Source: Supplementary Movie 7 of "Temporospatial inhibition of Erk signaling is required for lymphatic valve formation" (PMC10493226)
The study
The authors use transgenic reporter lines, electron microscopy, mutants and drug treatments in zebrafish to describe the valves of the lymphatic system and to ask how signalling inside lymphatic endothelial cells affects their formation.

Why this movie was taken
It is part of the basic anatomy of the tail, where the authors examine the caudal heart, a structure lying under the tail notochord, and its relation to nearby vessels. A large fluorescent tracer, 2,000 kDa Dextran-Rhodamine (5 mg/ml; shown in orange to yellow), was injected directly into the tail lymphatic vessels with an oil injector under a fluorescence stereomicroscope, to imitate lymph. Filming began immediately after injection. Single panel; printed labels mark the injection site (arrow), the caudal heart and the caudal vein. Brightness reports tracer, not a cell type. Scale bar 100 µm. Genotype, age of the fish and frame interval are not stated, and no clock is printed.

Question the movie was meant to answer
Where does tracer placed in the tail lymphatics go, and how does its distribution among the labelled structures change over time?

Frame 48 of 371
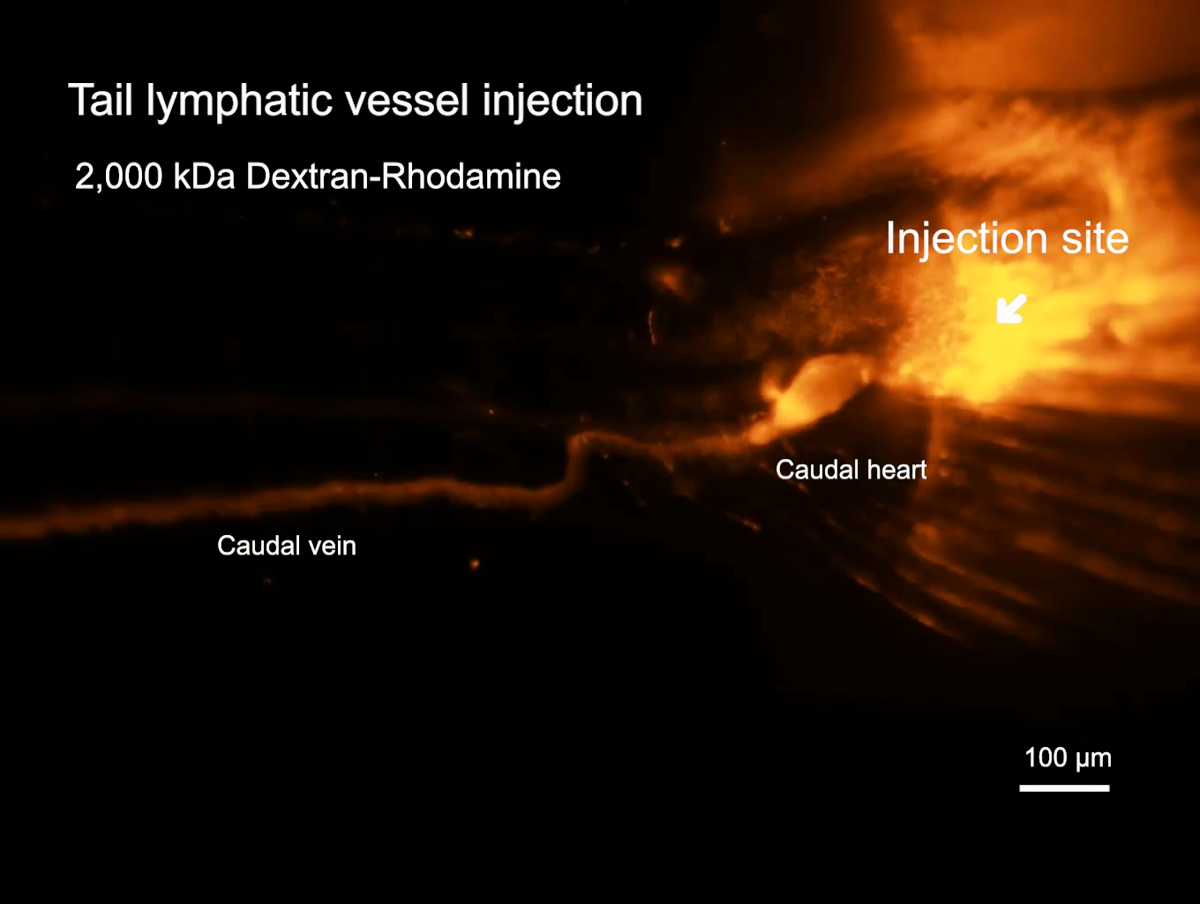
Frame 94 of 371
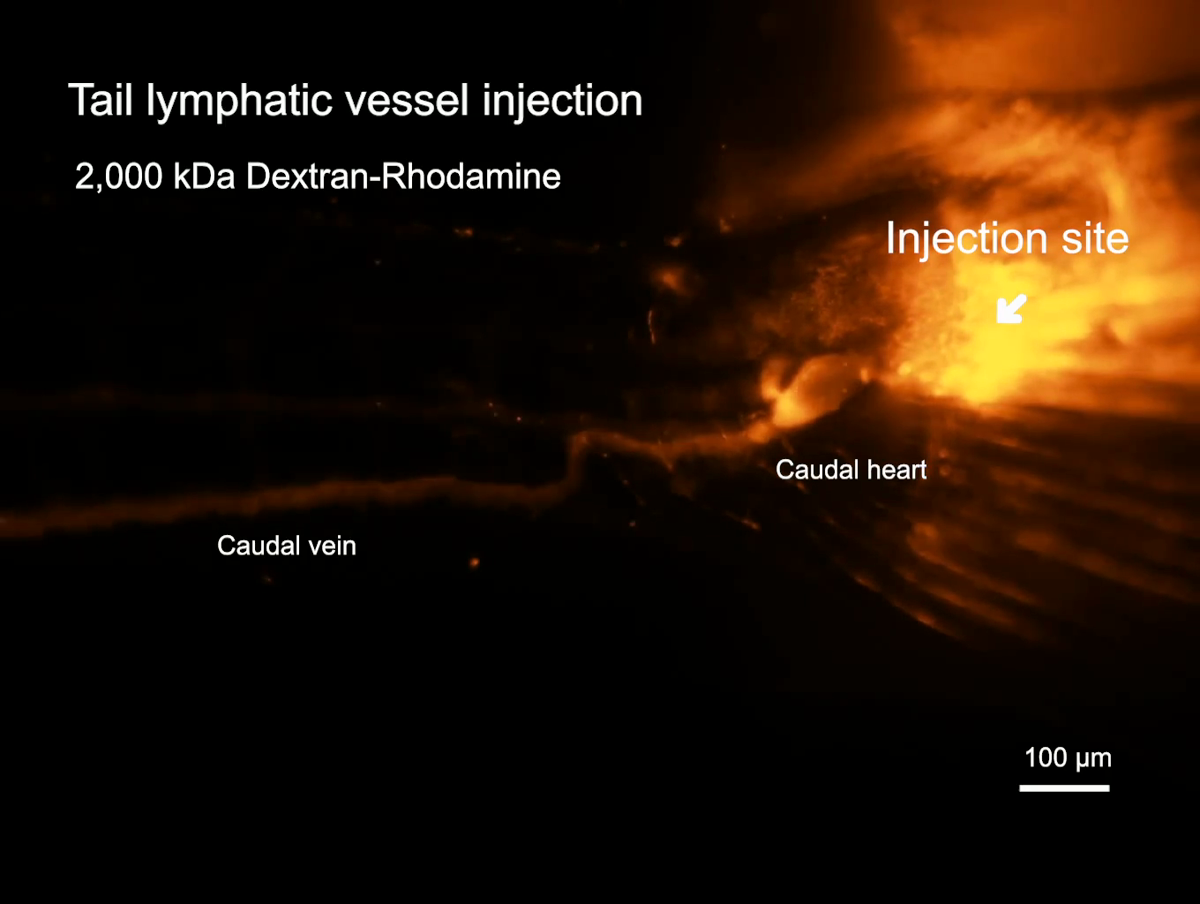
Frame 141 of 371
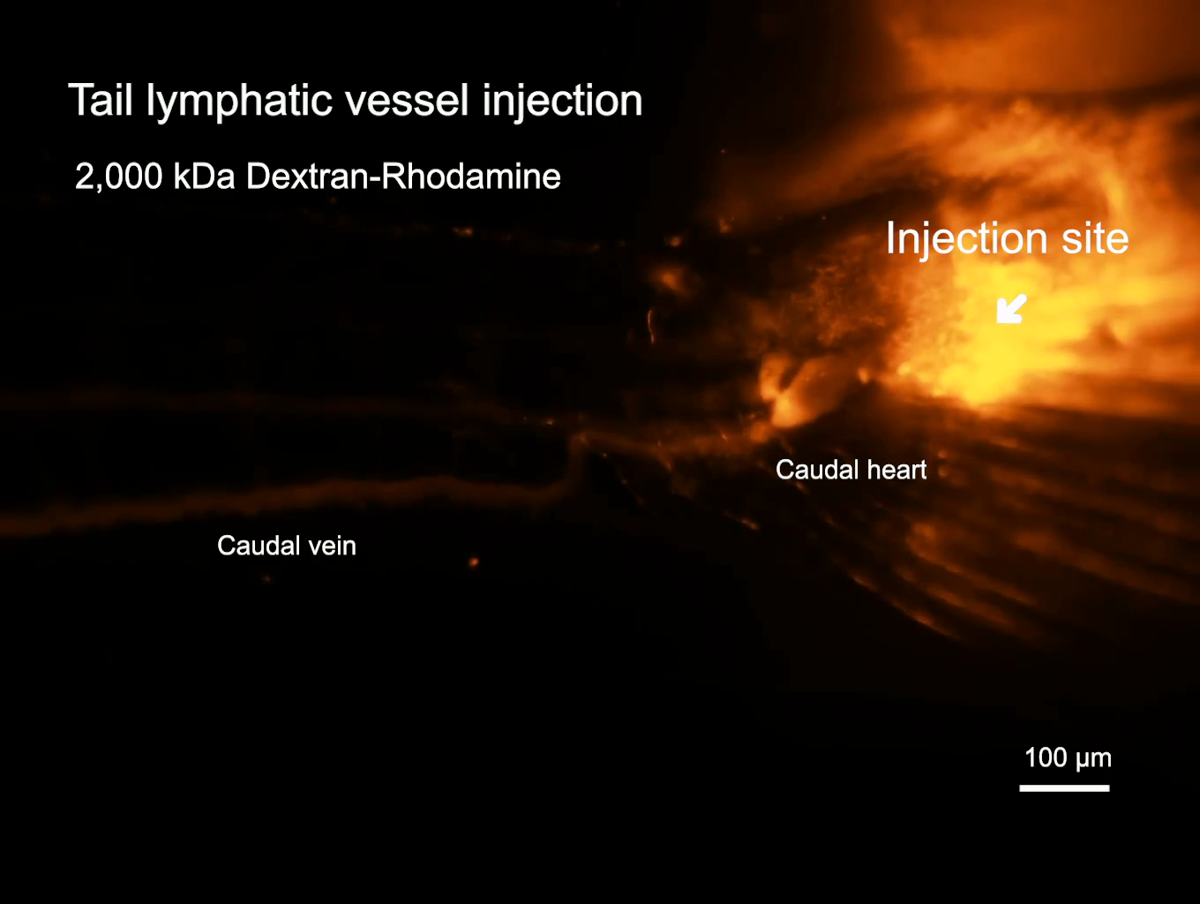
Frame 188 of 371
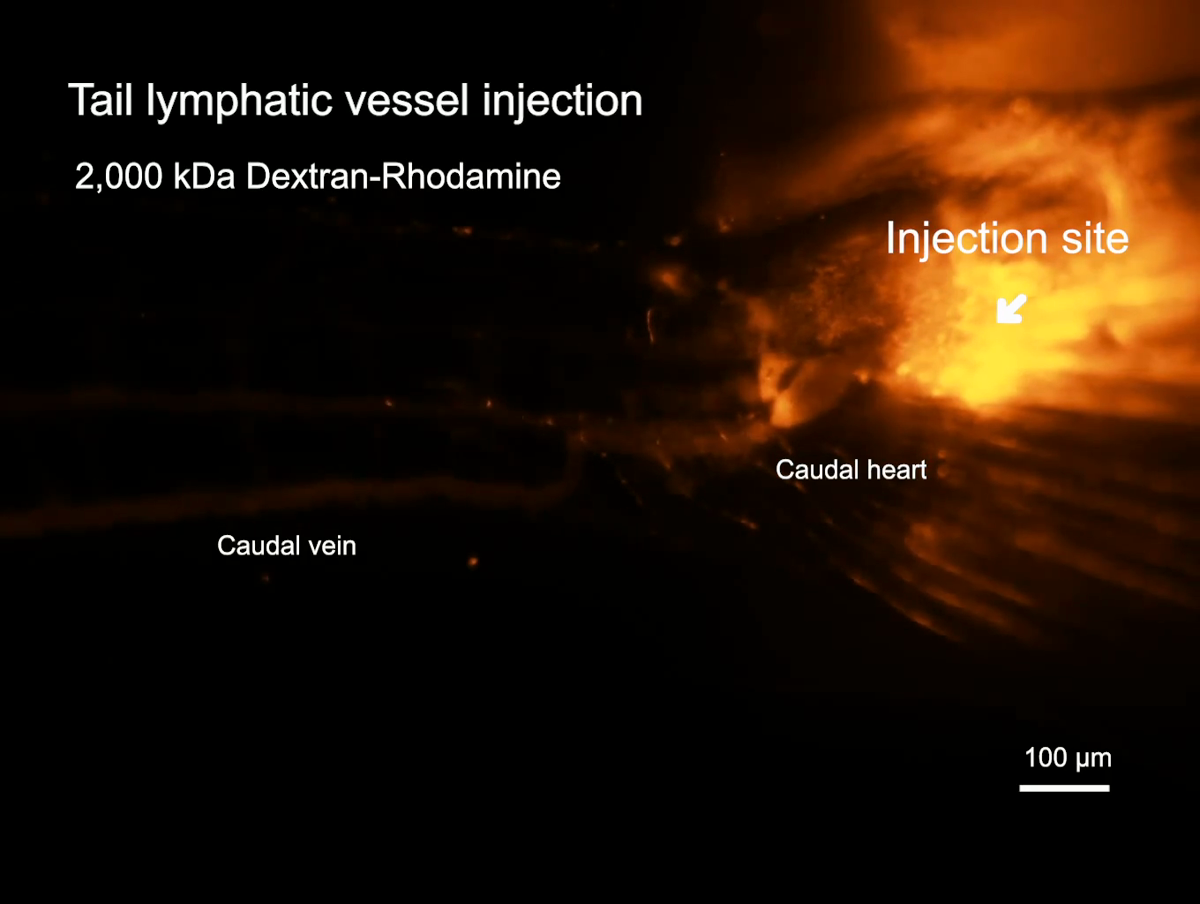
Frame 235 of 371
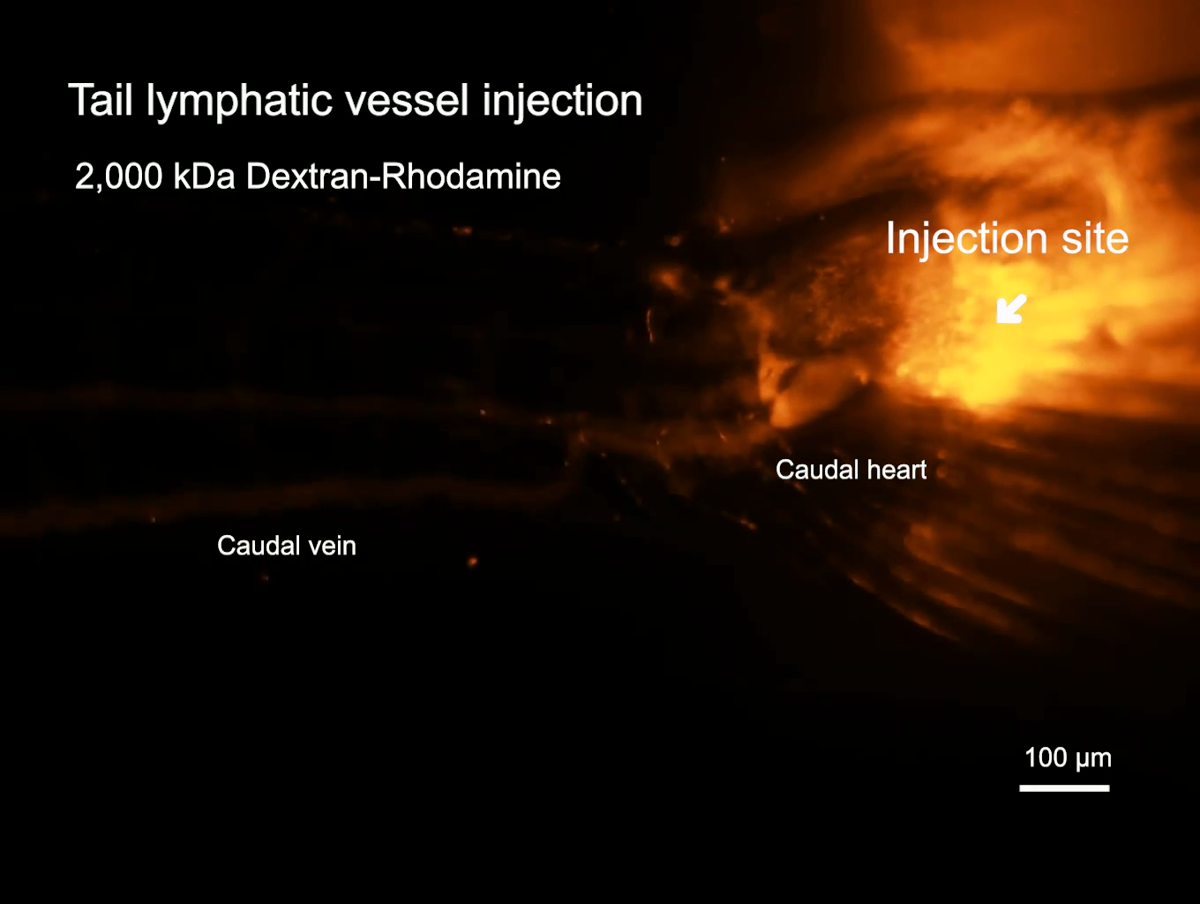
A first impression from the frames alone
A side branch fills outward from the chamber and empties slowly. Seen: a short stub becomes a pouch while the adjacent sac dims (frames 43 to 94), label then appears past its tip (170 to 191), and a narrow strand reaching a bright spot nearer the notochord is clear from about 223 and persists to the end. A particle in the lobe crept outward and later hardly moved. Inference: this is probably a vessel joining the chamber, filled against the expected lymph direction. A functioning one-way entry valve should resist that, so this branch may lack a competent valve, may be an outflow route, or may have been forced by injection pressure. The branch's anatomy and normal direction are not given in the background.

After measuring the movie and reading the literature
Tracer also enters a caudal heart side branch
In one filmed fish, dye injected into the tail lymphatics drains from the small caudal heart into the vein, but some also creeps into a side branch that resembles the lymphatic link to the trunk seen in the authors' own anatomy images, and clears from it only slowly.

What cannot be tested here comes first. This is one fish, one injection and one event. No low-pressure injection, no tracer placed at the far end and no vessel reporter in the same animal exist in these files, so the cause, the branch's normal direction and its valve state remain open.

The caudal heart is a lymphatic-like sac under the tail notochord. The authors use this movie only to show that it drains into the caudal vein. A second path is there too. A lobe at the notochord-facing corner of the venous end gains signal in absolute terms (101 to 304 summed units, frames 5 to 170) while the chamber beside it dims; references stay level or fall slightly. Half-rise times run away from the chamber: stub at frames 37-71, lobe 83-146, strand 164-177, far spot 195. An arm pointing back to the injected tissue follows at 214-238, with a small gain. So the lobe probably fed the strand.

Some measurements go the other way. The strand shows no order within itself, and its upper part glows weakly from about frame 105, before the part below it. This may be out-of-focus light or a second faint feed.

A particle in the lobe moves outward for about 20 frames and then nearly halts until 231, while chamber particles move towards the vein. By the end the lobe has lost about 17% and the chamber's venous end about 43%. Yet the strand keeps brightening, so slow outward movement may continue. The lobe clears slowly; that it is stagnant is not shown.

The branch resembles known anatomy. Fig. 1g and Movie 6 show a lyve1b-positive vessel rising from this corner to the dorsal trunk lymphatics, and Movies 8 and 9 show a pouch with an upward spike: 3 of 5 movies opened, perhaps two fish. The text states the link to the trunk lymphatics. The match is by position and shape in other fish.

The valve argument is weak. I found no statement of normal flow direction. The strand filled after the vein signal had mostly faded, which argues against the first bolus, but a second load reached the chamber later, so supply and pressure persisted. Normal valves may pass some backflow, and no valve could be placed at the mouth.

What is left as new is small: a filling sequence and slow clearance, in one fish, for a connection the authors already report as anatomy (PMC10493226).

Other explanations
1) Normal outflow from caudal heart to trunk lymphatics (about 30%). For: outward order, late filling, strand still rising at the end. Against: particle nearly halts at frames 171-231 and the lobe keeps tracer while clearer fluid passes the chamber.
2) Inlet with a missing or incompetent valve (about 20%, overlaps forced entry). For: outward entry. Against: normal direction is stated nowhere I read; an unlabelled gata2a+ body lies near the CH-CV valve in Movie 8 but I cannot place it at this mouth; normal lymphatic valves can pass some backflow.
3) Second feed or uptake from the injected tissue (about 10%). For: weak early glow at y305-315. Against: tissue-side arm half-rises last, though with a small gain.
4) Vein or tissue-plane leak (about 10%). For: Movie 6 shows a flk+ branch just beside the lymphatic one. Against: lobe shape fits the lyve1b+ pouch.
5) Glare or drift (about 2%). Against: absolute gains of about 200 (lobe) and 165 (spot) with stable references.

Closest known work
PMC10493226 (source, opened): nearest. Same junction given as anatomy; left as new is only the filling sequence and slow clearance in one fish. PMC9299638 (opened, passages): tracer injected into facial lymphatics of zebrafish was often blocked at a valve site, depending on anaesthesia; similar method, other site, opposite outcome. PMC10915029 (opened, passages): immature mouse lymphatic valves leak, mature ones generally do not. PMC6650476 (opened, passages): valves biased open can allow backflow, so backward filling need not mean a defect. Nine searches gave no tracer study of this branch; older fish anatomy is poorly covered by that search.

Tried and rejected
Unmasking by chamber dimming: rejected by absolute gains. Drift: measured, too small. Strand fed from injected tissue: disfavoured by half-rise order, not excluded because of the weak early glow. Valve at the mouth: planes of Movies 8 and 9 inspected, undecided. Lobe particle after about frame 231: tracker unreliable. First full-stack run failed for memory. Automatic scale-bar reading failed; length read from the contact sheet. Withdrawn from my first version: the statement that the authors' diagram omits the branch, full stagnation, and a count of seven searches (it was nine).

